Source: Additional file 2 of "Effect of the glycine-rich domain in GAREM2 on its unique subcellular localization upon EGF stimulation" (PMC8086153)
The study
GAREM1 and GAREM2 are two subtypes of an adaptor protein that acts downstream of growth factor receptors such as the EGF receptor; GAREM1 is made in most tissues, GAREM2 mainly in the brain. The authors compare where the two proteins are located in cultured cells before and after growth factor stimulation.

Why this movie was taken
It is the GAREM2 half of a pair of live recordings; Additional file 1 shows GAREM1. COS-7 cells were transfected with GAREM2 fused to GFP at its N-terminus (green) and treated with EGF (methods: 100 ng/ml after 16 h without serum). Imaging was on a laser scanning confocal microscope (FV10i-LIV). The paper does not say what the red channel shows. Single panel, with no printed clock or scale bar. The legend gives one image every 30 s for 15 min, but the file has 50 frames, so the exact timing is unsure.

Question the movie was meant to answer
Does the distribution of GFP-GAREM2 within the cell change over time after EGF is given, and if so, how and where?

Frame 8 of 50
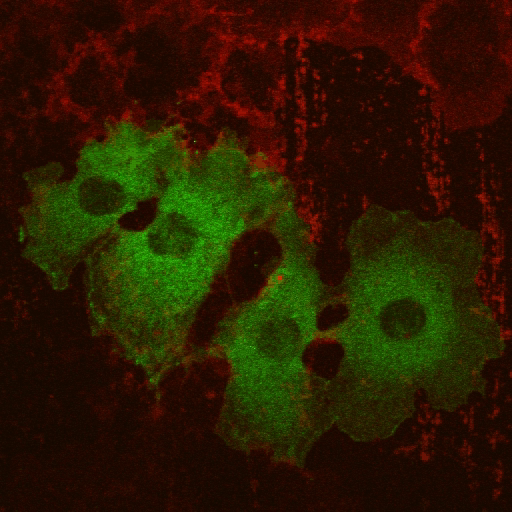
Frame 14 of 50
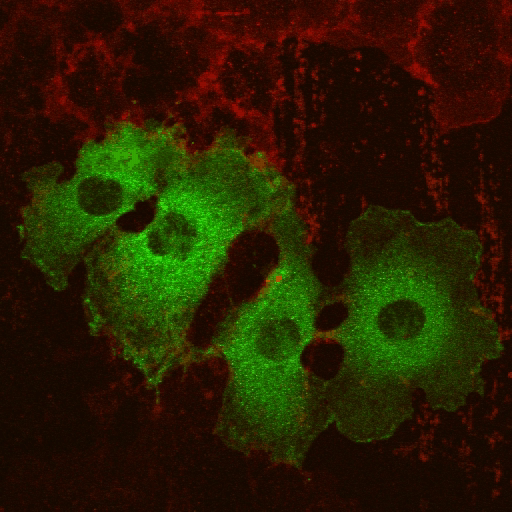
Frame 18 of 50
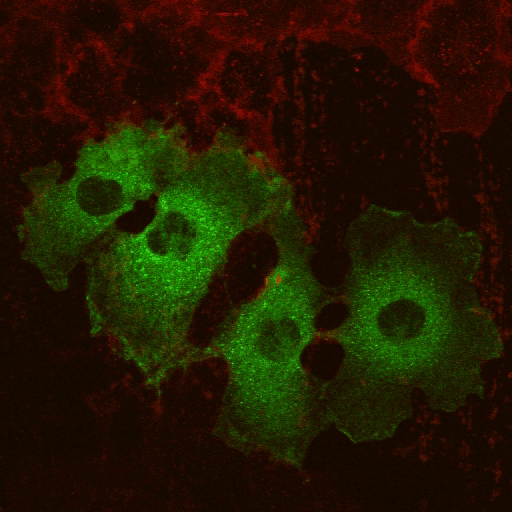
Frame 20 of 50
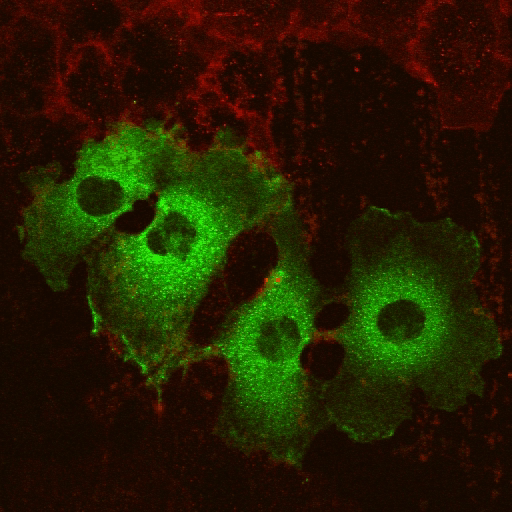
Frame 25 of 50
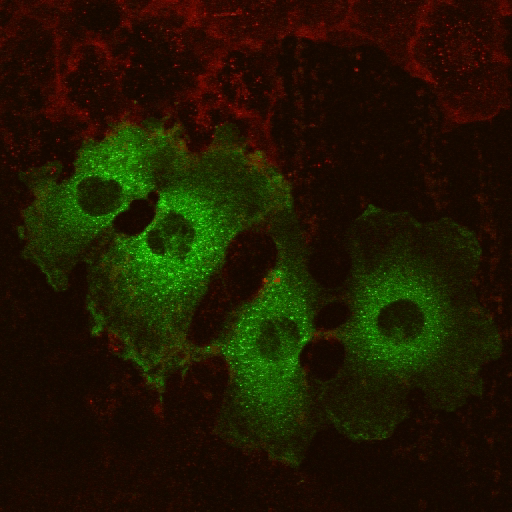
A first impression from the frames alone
GAREM2 grains appear first in the brighter cells and stay where the diffuse pool is densest, as a concentration threshold would predict. Seen: the brighter large left-hand and central cells become granular from about frames 11-14. The dimmer isolated cell follows at about frames 18-25 and catches up near frame 40. Grains fill the dense perinuclear zone and spare the thin lamellae, and most hold position between frames. No inward stream of grains is seen. Inference: this order and placement fit local assembly from the pool, either as condensates or as multivalent adaptor clusters built through proline-rich and phosphotyrosine contacts. It fits less well with GAREM2 riding receptor vesicles in from the edge. Loading onto endosomes already near the nucleus remains a strong rival. Only a few cells are compared, and brightness also reflects thickness.

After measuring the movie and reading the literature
Apparent head start in brighter cells is visibility
In one movie of four cells, grains of the adaptor GAREM2 grow at about the same time in every cell after growth factor is added; the brighter cells seem to start earlier mainly because the same relative clumping is easier to see in a brighter cell.

What cannot be tested here comes first: grain onset against calibrated expression in many cells, single-grain recovery after bleaching, and endosome markers. There are four GAREM2 cells in one movie, spanning a 1.5-fold brightness range.

After EGF, GFP-GAREM2 in all four cells changes from diffuse to granular around the nucleus. This is real and is the paper's main result, shown for the same field in Fig. 1c and tied to a glycine-rich region. The two GAREM1 cells show no comparable build-up.

The new claim was that brighter cells go first, as a concentration threshold would predict. With a fixed grey level that order is there: the brightest cell reaches 1, 2 and 4 spots per 1000 pixels at frames 11, 14 and 19, the isolated cell at 20, 21 and 29. But an equal fractional excess is brighter in a brighter cell. Measured relative to local background, the isolated cell is not detectably late against any of the three others: lags -0.25, -1.75 and -0.25 frames, all intervals including zero. An imposed 7-frame delay was detected in all three comparisons; 4 frames in only one. When the three brighter cells were dimmed and noise-matched to the isolated cell, their onsets became 20-21, 21-30 and 30-42, no longer clearly ahead of it. Brightness is therefore sufficient to explain the order.

Evidence against this reading remains. The far-left cell tends to lead by 1.5-3 frames at some thresholds, with wide error. Within cells, early gain in contrast rises with local brightness in two of four, and one cell's dim edge lags by about 12 frames. In the other direction, rise time is flat in the isolated cell, and late contrast is not highest in the brightest fifth of any cell, though in three it peaks in the second-brightest. Brightness is confounded with distance from the nucleus and thickness, so a threshold below all four cells is not excluded.

Most grains hold position. A slow inward creep, 0.05-0.13 pixels per frame, appears in three of four cells after frame 24; drift and retraction are of similar size, although one creeping cell does not shrink.

The nature of the grains is untested. Red puncta build up in neighbouring cells over the same period, but red is undocumented and the movie's colour compression prevents a conclusion about overlap. Clusters and endosome loading are both open and may coexist.

Verdict: real, published grains; an onset order explained by visibility; a concentration threshold not supported and not refuted in general.

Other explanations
1. Concentration threshold acting within this brightness range, as proposed. FOR: early gain follows local intensity in cells 2 and 4, and cell 2's dim edge lags; grains sparse in lamellae. AGAINST: isolated cell not delayed against 3 of 3 cells; brightest cell not first; cell 4 rise time flat; late contrast not highest in brightest fifth. About 15%. A threshold below all four cells is not excluded.
2. Condensates or multivalent clusters. FOR: mostly persistent positions; glycine-rich region required (paper). UNTESTED: fusion, FRAP, solubility. About 45%.
3. Loading onto endosomes. FOR: red puncta build up in neighbouring cells over the same minutes; partial EGFR overlap in fixed cells (Fig. 3d); fine-scale red-green correlation rises from about 0 to about 0.5, with grain slope above bulk slope in 4 of 4 cells. AGAINST: red undocumented; compression and bleed-through confound it; overlap in Fig. 3d only partial. About 45%; may coexist with 2.
4. Inward transport from the edge. FOR: creep in 3 of 4 cells, including cell 2 which does not shrink. AGAINST: only a few pixels in total; no visible incoming front. About 10% as main source.
5. Focus change. FOR: glass marks, and GFP in the outer zones of cells 2 and 4, fade by about a third. AGAINST: gradual build-up over 40 frames. About 5% as cause of grains; could alter contrast.

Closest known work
PMC8086153 (source, opened) is nearest: same grains and same cells; it does not analyse order or brightness. Left as new: only the negative result that the isolated cell has no detectable relative-contrast delay. PMC9181613 (opened, passages): EGFR tail and Grb2 condense on a reconstituted membrane; same pathway, not GAREM2, not cytoplasmic grains. PMC7889693 (opened, passages): APPL1-EGF endosomes reach the perinuclear region by dynein within ten minutes; similar timescale, but directed transport. PMC4181756 (opened, passages): Eps15 localises to endosomes in EGF-treated cells; precedent for the endosome rival. PMC8289413 (abstract only): thresholds and buffering in condensates. Searches found no test of GAREM2 grain onset against expression.

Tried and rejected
A first autocovariance with a broad high-pass was dominated by existing texture; successive-frame products replaced it. Thresholds of 1-4e-4 gave unstable onsets. Contrast-based spot counts have a noise background before grains appear, worst in dim outer zones. Plain rescaling without noise matching was superseded by the noise-matched test. Threshold-crossing power was uneven (imposed 4 frames read as 1/1/4, 8 as 5/5/8), so whole-curve shifts were added. Full-resolution red in grains was rejected as a colour-compression effect; 4x-binned images do not settle co-localisation. Saturation rejected.

